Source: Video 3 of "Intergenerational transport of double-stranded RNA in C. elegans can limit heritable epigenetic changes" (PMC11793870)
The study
The authors ask how double-stranded RNA in a parent's circulation reaches the germline and progeny, and how the dsRNA importer SID-1 affects gene expression there. One gene they follow is sdg-1, which lies within a retrotransposon. Earlier protein-interaction studies listed its protein among interactors of germ granule components.

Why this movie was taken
It is part of the description of where SDG-1 protein is found in living animals. Both identical sdg-1 loci carry mCherry at the 3' end, in an otherwise wild-type background. Single panel, fluorescence only, inverted grey scale: darker means more signal. The field includes oocytes of the proximal germline (the -1 oocyte is the next to be fertilized) and early embryos in utero, around the time of cell divisions. The authors caution that dark dots around the proximal germline may be non-specific, and that the intestine can show autofluorescence. Scale bar 20 µm. No clock is printed; the frame interval is not given. The file has 40 frames but only about 4 distinct images.

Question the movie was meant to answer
Where within oocytes and early embryos is SDG-1::mCherry, and does its distribution change over time?

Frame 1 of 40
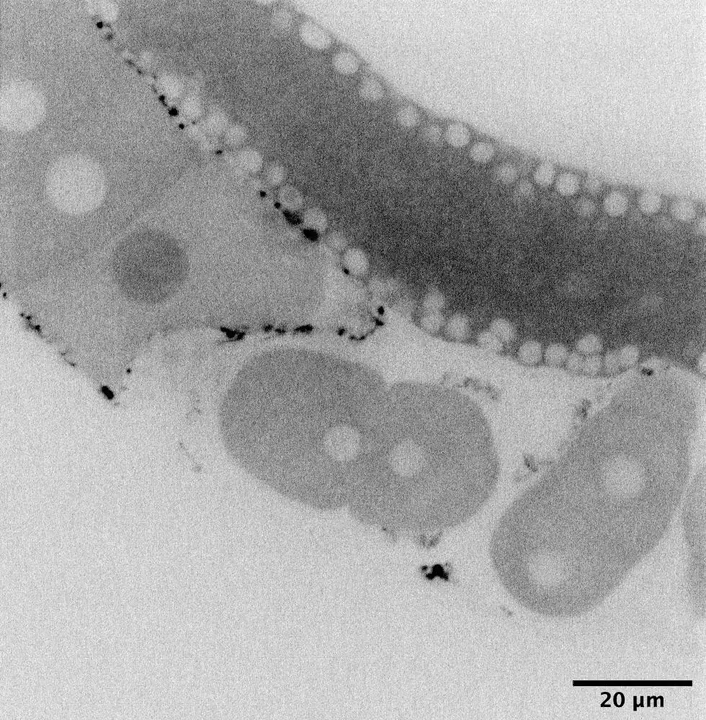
The proximal gonad works as an assembly line: oocytes arrested in meiotic prophase grow in single file toward the spermatheca, where sperm-derived signals trigger maturation. The -1 oocyte is then ovulated and fertilized, and the zygote begins dividing in the uterus. SDG-1::mCherry, made from both endogenous loci, reports where this protein sits along that sequence. The movie asks whether its location changes with maturation and division.

SDG-1 is spread through the cytoplasm of oocytes and embryos, but its nuclear level depends on stage. The -1 oocyte has more signal in its large, still sharply bounded nucleus than in its cytoplasm, whereas the younger oocytes behind it have depleted nuclei. This suggests nuclear entry or retention switches on late, probably as maturation approaches. Both embryos again have SDG-1-poor nuclei. In the one nearest the oocytes, two nuclei of nearly equal size, each about 6 µm across, flank a constriction, one in each half. That fits an early two-cell embryo whose daughter nuclei have just re-formed, though a zygote with a pseudocleavage furrow and two pronuclei cannot be excluded from one image. Its neighbour, with nuclei about 20 µm apart, is probably also two-cell. Their SDG-1 is probably largely maternal.

No perinuclear puncta, as germ granule enrichment might produce, are evident. The intense dots around the germline may be non-specific, and the strong intestinal signal may include autofluorescence.

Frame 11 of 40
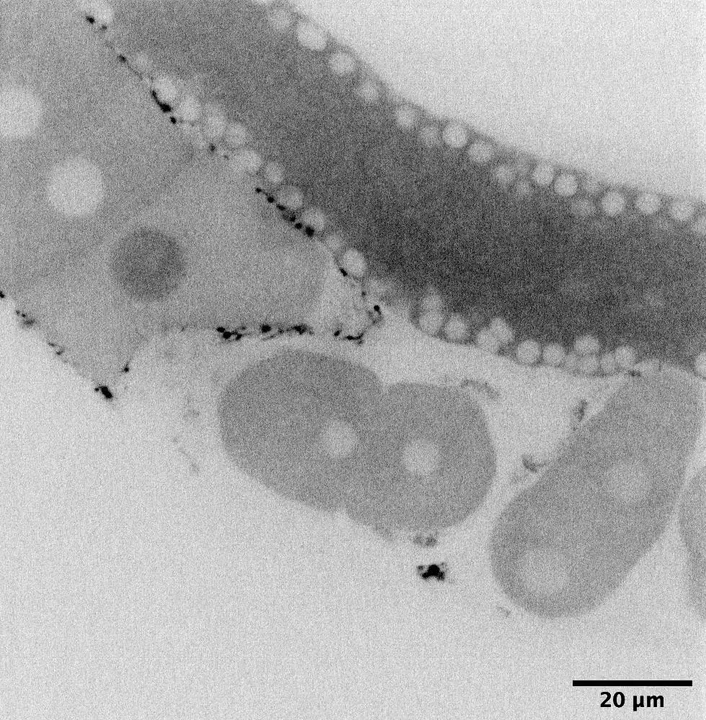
The embryo nearest the oocytes is moving its nuclei apart, from roughly 11 to 14 µm, while the constriction between its halves persists. Pronuclei about to meet would close the gap, so this supports an early two-cell embryo whose daughter nuclei are moving away from the new cell boundary, probably carried by their centrosomes and microtubules. Both nuclei still hold little SDG-1::mCherry.

In the neighbouring embryo SDG-1 is probably starting to enter the nuclei. Both have lost about a third of their contrast with the cytoplasm without shrinking, and the one farther from the intestine has widened from about 6 to 8 µm. A nucleus sliding out of focus should look narrower as it pales, and the nuclei of the first embryo keep full contrast, so focus is a poor explanation. Nuclear growth and rising permeability as mitosis approaches would fit.

The -1 oocyte keeps SDG-1 enriched in an intact, rounded nucleus while the younger oocyte nuclei stay depleted, so that difference persists and obvious envelope breakdown has not occurred. The intense dots along the gonad edge rearrange, perhaps as sheath cells contract, and say little about SDG-1.

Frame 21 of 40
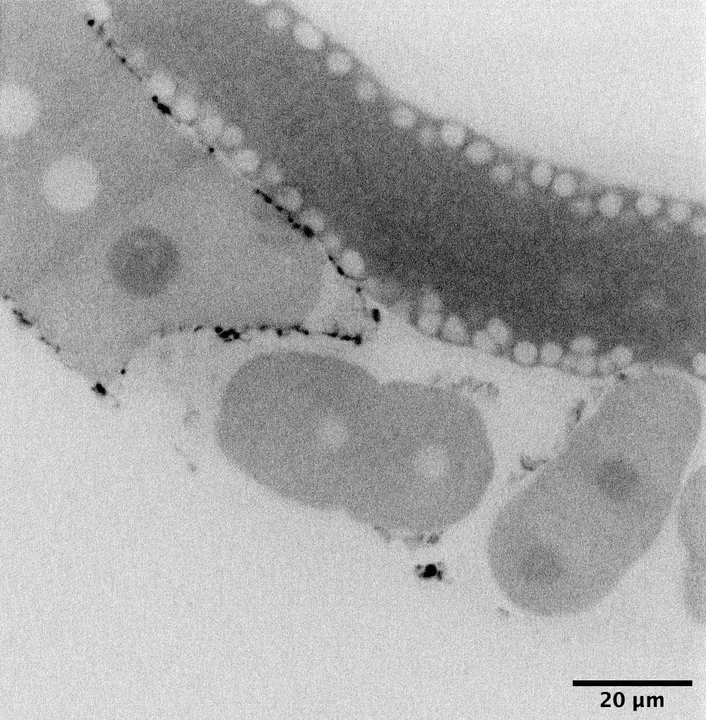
SDG-1 has now accumulated in the nuclear regions of the neighbouring, probably two-cell, embryo. Both were poorer in SDG-1::mCherry than the cytoplasm and now exceed it by roughly 40%, slightly more in the one nearer the intestine; the two regions are about equal in size, near 7 µm. A focus shift could pale a nucleus but would not reverse its contrast. The embryo is probably entering mitosis, when nuclear pores and then the envelope become permeable. Entry followed by simple mixing would only equalise levels, but no specific binding is needed to go further: in C. elegans oocytes an inert tetrameric GFP concentrates in the nuclear volume at envelope breakdown, apparently because organelles are kept out of it (PMC11222656). SDG-1 may do the same here; binding to chromatin or spindle material, or regulated import, remains possible without a chromatin or envelope marker.

The embryo nearest the oocytes keeps SDG-1-poor nuclei while they separate further, from about 14 to 18 µm. They look a little smaller and less sharply bounded. Nuclei filling before mitosis should not shrink, so these are more likely drifting out of the focal plane. The -1 oocyte still enriches SDG-1 in a rounded nucleus, so obvious envelope breakdown is not required there.

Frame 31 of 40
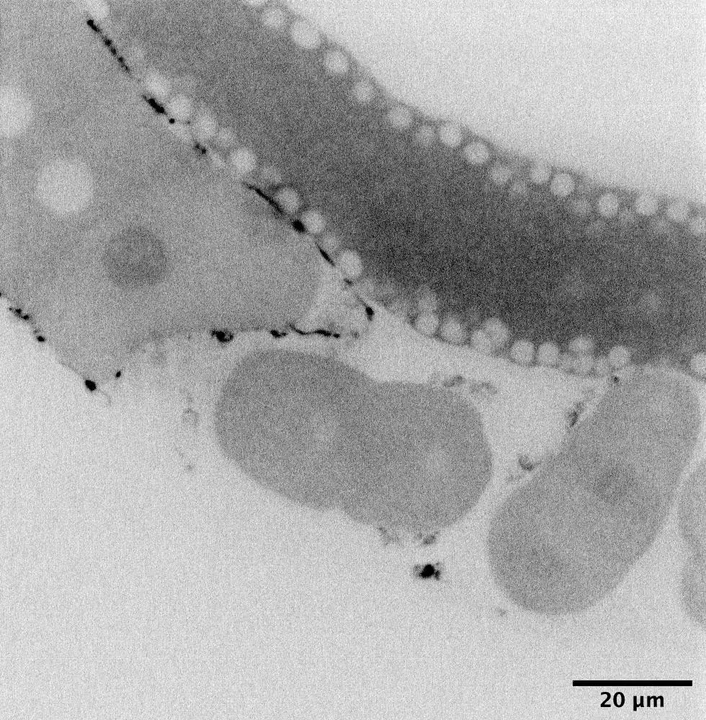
SDG-1::mCherry is leaving, or being diluted from, the nuclear regions of the neighbouring, probably two-cell, embryo. The region nearer the intestine keeps its size but its excess over the cytoplasm falls from about 45% to 30%; the other falls from about 40% to under 20% and looks more elongated. Accumulation there was thus transient, as expected if these cells are passing through mitosis and the protein disperses once whatever concentrates it is dismantled. No separated chromosomes or new furrow confirm division, and focus could contribute.

The embryo nearest the oocytes now has nuclei about 20 µm apart, and they have paled toward cytoplasmic level. This does not clearly repeat its neighbour's filling step: the neighbour's nuclei kept or gained size as they paled, whereas these have shrunk in outline, from about 6 to between 4 and 5 µm since the start, with blurred edges. Nuclei sliding out of the focal plane explain that better than SDG-1 entry, so this embryo gives no firm second example.

The -1 oocyte still enriches SDG-1 in its nucleus, but less strongly, and the nucleus looks slightly narrower while staying rounded and bounded. Early envelope permeabilisation is possible, but the younger oocyte's nucleus also loses a little contrast, so focal drift probably contributes. The younger oocyte nuclei remain depleted.

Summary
Oocytes mature in single file before fertilization and division in the uterus. Throughout, SDG-1::mCherry fills the cytoplasm, but its nuclear level depends on stage. The -1 oocyte concentrates it in its nucleus in all four distinct images, while younger oocyte nuclei stay depleted. By frame 31 the -1 nucleus is somewhat narrower and paler but still rounded and bounded; ovulation is not seen.

The probably two-cell embryo farther from the oocytes starts with SDG-1-poor nuclei (frame 1), which pale without shrinking (frame 11), become SDG-1-rich (frame 21) and then lose contrast (frame 31). This transient accumulation fits passage through mitosis. The embryo nearest the oocytes, probably early two-cell, moves its nuclei from about 11 to 20 µm apart. The notch between its halves becomes shallower, as when new daughter cells flatten together. Its nuclei fade by frame 31, but they also shrink in outline and blur, so focal drift explains this better than SDG-1 entry. The frame interval is unknown, so these steps cannot be put in minutes.

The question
The movie answers this partly. SDG-1::mCherry is cytoplasmic in oocytes and embryos, enriched in the -1 oocyte nucleus and depleted from younger oocyte nuclei (frames 1 to 31). Its distribution does change: one embryo goes from nuclear depletion (frames 1 and 11) to enrichment (frame 21) and partial dispersal (frame 31). The other embryo does not convincingly repeat any of this here, so the cycle is seen once. Videos 2 and 4 of the paper, apparently of the same animal earlier and later, show the same reversal in a zygote and in the larger cell of a two-cell embryo, so it recurs.

A link to cell division is likely but unproven, because chromosomes, envelope and spindle are unmarked and only four time points exist. No germ granule-like puncta are evident, but one focal plane cannot exclude them. Dots around the germline and intestinal signal remain uninterpretable without an untagged control.

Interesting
1. Adjacent oocytes have opposite nuclear SDG-1 contrast. Import or retention may switch on late, perhaps with maturation signalling. I am confident of the difference, not the cause. Imaging feminized worms, without sperm and then after mating, with free mCherry as a control, would test this.

2. The -1 nucleus narrows from about 12.3 to 10.9 µm as its SDG-1 fades. Early envelope permeabilisation could release the protein, but the neighbouring younger nucleus also narrows, from about 10.2 to 9.6 µm, and loses about a tenth of its contrast, so focal drift accounts for part of it. Confidence in a real change is low. Z-stacks with lamin and histone markers through ovulation would separate these.

3. In the dividing embryo SDG-1 overshoots the cytoplasm by about 40%. An inert GFP tetramer also concentrates in the nuclear volume when the oocyte envelope breaks down (PMC11222656), so the overshoot may be passive exclusion from organelle-filled cytoplasm. The two regions are similar in size, but the one farther from the intestine is weaker at frame 21 and fades further by frame 31. In C. elegans AB divides before P1, so it may be ahead; unequal focus is an alternative. Confidence is low to moderate. Fast stacks with histone and P granule markers, beside an inert mCherry of similar size, would identify the cells and test for specific binding.

